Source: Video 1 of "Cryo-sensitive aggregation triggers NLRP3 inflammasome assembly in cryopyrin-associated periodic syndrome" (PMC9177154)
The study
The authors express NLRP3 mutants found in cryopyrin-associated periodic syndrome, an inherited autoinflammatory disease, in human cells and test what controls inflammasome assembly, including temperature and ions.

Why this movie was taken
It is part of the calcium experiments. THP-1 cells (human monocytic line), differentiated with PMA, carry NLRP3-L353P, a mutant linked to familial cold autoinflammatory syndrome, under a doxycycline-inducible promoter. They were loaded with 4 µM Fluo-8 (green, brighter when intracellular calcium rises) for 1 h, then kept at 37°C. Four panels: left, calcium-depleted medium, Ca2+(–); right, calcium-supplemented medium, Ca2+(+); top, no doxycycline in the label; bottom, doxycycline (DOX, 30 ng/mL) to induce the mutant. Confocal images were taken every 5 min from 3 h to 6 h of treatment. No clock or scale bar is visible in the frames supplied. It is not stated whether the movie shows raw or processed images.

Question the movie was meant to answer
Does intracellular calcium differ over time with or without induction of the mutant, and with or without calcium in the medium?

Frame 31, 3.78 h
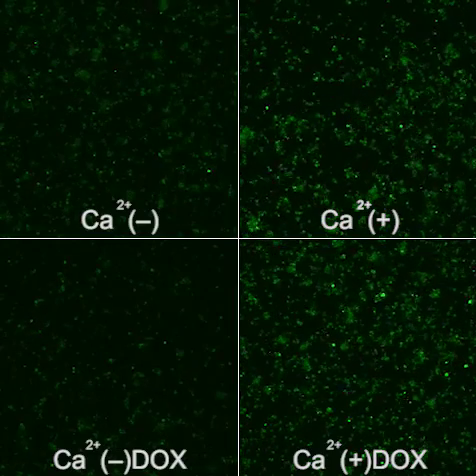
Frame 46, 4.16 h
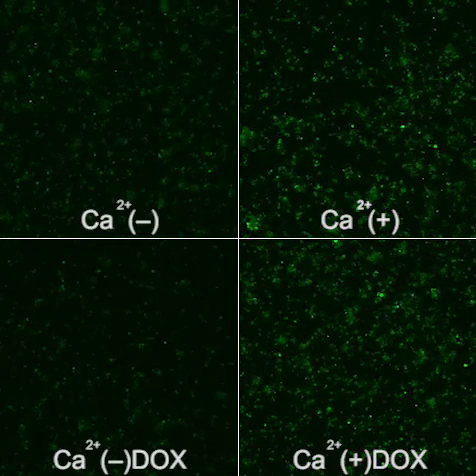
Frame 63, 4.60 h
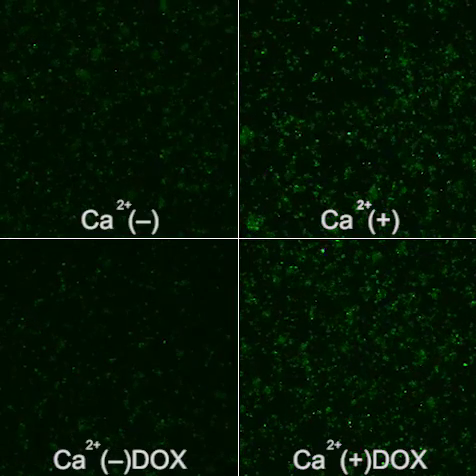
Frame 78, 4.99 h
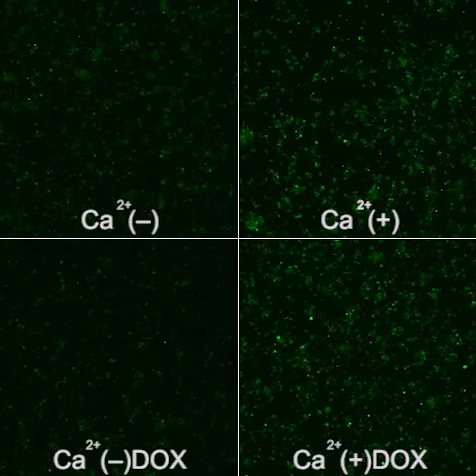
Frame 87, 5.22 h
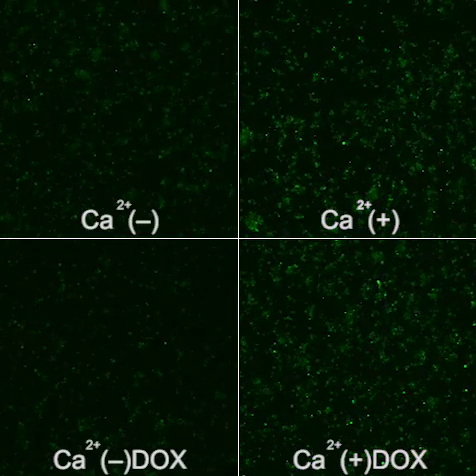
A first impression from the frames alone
One-image calcium flares need both mutant induction and external calcium, and often leave a dimmer site. Frames show: a dim cell becomes one of the brightest objects in the field and is usually gone by the next 5-min image. The notes count about sixty such flares, against three without doxycycline and none in either depleted culture. Flare sites are on average dimmer afterwards. Knowledge: gasdermin D pores admit calcium and can let small dyes escape. Inference: each flare is the short interval between pore opening and dye loss, so Fluo-8 acts as a one-shot marker of lysis or permeabilisation. The absence of flares in depleted medium also argues against a large store-release component, although empty stores or failed assembly would give the same result.

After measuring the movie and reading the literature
Dying mutant cells flash calcium once, then dim
When the disease mutant is switched on and calcium is present outside, single cells light up with calcium in just one five-minute image and their sites are often darker afterwards, as expected if calcium enters and the dye then leaks as the cell dies; the source paper already shows this sequence.

What the movies cannot settle comes first. They carry no membrane-integrity dye, the paper has no gasdermin D-null cells, and flares are too sparse to show that a cell flares only once: 2 repeat pairs among 47 events, where chance gives 3.

The flares themselves are real. In induced cells with external calcium I count 47; in the uninduced neighbour 6, of which 4 are drifting specks; in both depleted panels none. Forty-six of 47 last one image, 42 are among the ten brightest objects in the field, and only one was already rising in the image before. Dim depleted panels would have shown flares in proportion to their brightness, though not weaker ones. In the second movie there are 56 flares, against one with the caspase-1 inhibitor and none without induction.

Sites are then often dimmer: 34 of 40 fall below matched unflared places, and 33 of 47 in the second movie. A placebo test at the same sites before the flare shows no such fall (11 of 42 and 16 of 52). A compression keyframe does not remove it. The loss is incomplete: among visible cells, 15 of 28 and 13 of 33 lost more than half their signal, against about 12% of controls. 'Often dimmer' is right; 'each flare is lysis' is too strong.

The best reading is calcium entry in a cell committed to pyroptosis, then leakage of the dye. The authors show this in 10 and 5 chosen cells: Fluo-8 peaks while fluorescent protein is retained and SYTOX excluded; minutes later Fluo-8 is below its start, protein is lost and SYTOX enters (Figure 6 supplement 2). Figure 6D-F counts the events with and without calcium and Figure 7 shows caspase-1 dependence.

The entry route is open. The first reader names gasdermin D; the authors favour pannexin 1 because its inhibitor about halves the events. Nor do the depleted panels prove influx: specks per nucleus at 6 h are about fivefold fewer without calcium (Figure 5D), so assembly itself largely fails there.

Elsewhere, Fluo4 rising minutes before propidium iodide entry is known in mouse macrophages (PMC6294780). What remains new is only the field-wide measure of dimming.

One mismatch: Figure 6E shows no induced events before about 4.2 h, whereas the movie has nine by 4.06 h; a different replicate or criterion is likely.

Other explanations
1) Ordinary reversible calcium transients. For: 6 of 40 and 14 of 47 sites are not below controls, about half of visible cells keep more than half their signal, and re-flaring is at chance so cannot exclude it. Against: dimming after but not before flares; loss of protein and SYTOX entry in the cells the authors followed. About 10% as the main cause.

2) Debris or cells drifting through focus. Explains 4 of 6 uninduced and most Ca(-)DOX events; does not explain VX-765 sensitivity or stationary flares with later dimming. About 3%.

3) Compression or display artefact. Against: flares depend on treatment, recur in a second movie, and the dimming survives the keyframe. About 1-2%.

4) Pannexin 1 rather than gasdermin D as the route. Same calcium-then-leak explanation; the inhibitor effect is partial. Undecided.

5) Depleted cells lack flares because assembly fails. Supported: ASC specks per nucleus at 6 h are about 0.03 in Ca(-)DOX against about 0.15 in Ca(+)DOX (Fig 5D); EGTA also cuts specks (Fig 5 suppl 1E). So the depleted panels alone do not prove influx or exclude store release.

6) Detachment or shrinkage of dying cells causes part of the dimming. Not excluded; compatible with death.

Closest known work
PMC9177154 (source; opened) is the nearest: same cells, flares, calcium and caspase dependence, then loss of Fluo-8 and protein and SYTOX entry, in 10 and 5 chosen cells. Left as new: only the field-wide count of dimming (34 of 40 and 33 of 47 sites), a quantitative extension.

PMC6294780 (opened): Fluo4-loaded mouse macrophages; calcium rise precedes propidium iodide by 12-15 min (LeTx) or 6-9 min (FlaTox). Same order; different cells, triggers and imaging interval.

PMC5682879 (opened): SYTOX entry, then cytosolic fluorescent protein loss 4-5 min later; no calcium in the passages read.

PMC8748731 (opened): optogenetic gasdermin D gives local, repeated calcium flares; differs from whole-cell, single-image flares.

PMC13345548 (opened): gasdermin pores cause calcium influx, including THP-1; no single-cell flare in the passages read.

PMC7773185 (opened): calcium influx promotes caspase-4 pyroptosis in infected epithelium; different order of events.

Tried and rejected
Rejected: a per-pixel onset detector, which gave 114 events in the uninduced Ca(+) panel against 157 induced because cells move. My earlier claim that 'almost none flare again' supports one-shot behaviour is withdrawn: the rate is at chance in Video 1 and at the low edge of chance in Video 2. Dim-panel insensitivity was rejected for flares in proportion to panel brightness, not for weaker ones. Compression as the cause of dimming was rejected by the keyframe test. Ordinary fading or site selection as its cause was rejected by the placebo: before flaring, the same sites fade less than controls. A literature search on Fluo-8 dye loss in pyroptosis gave no closer paper.

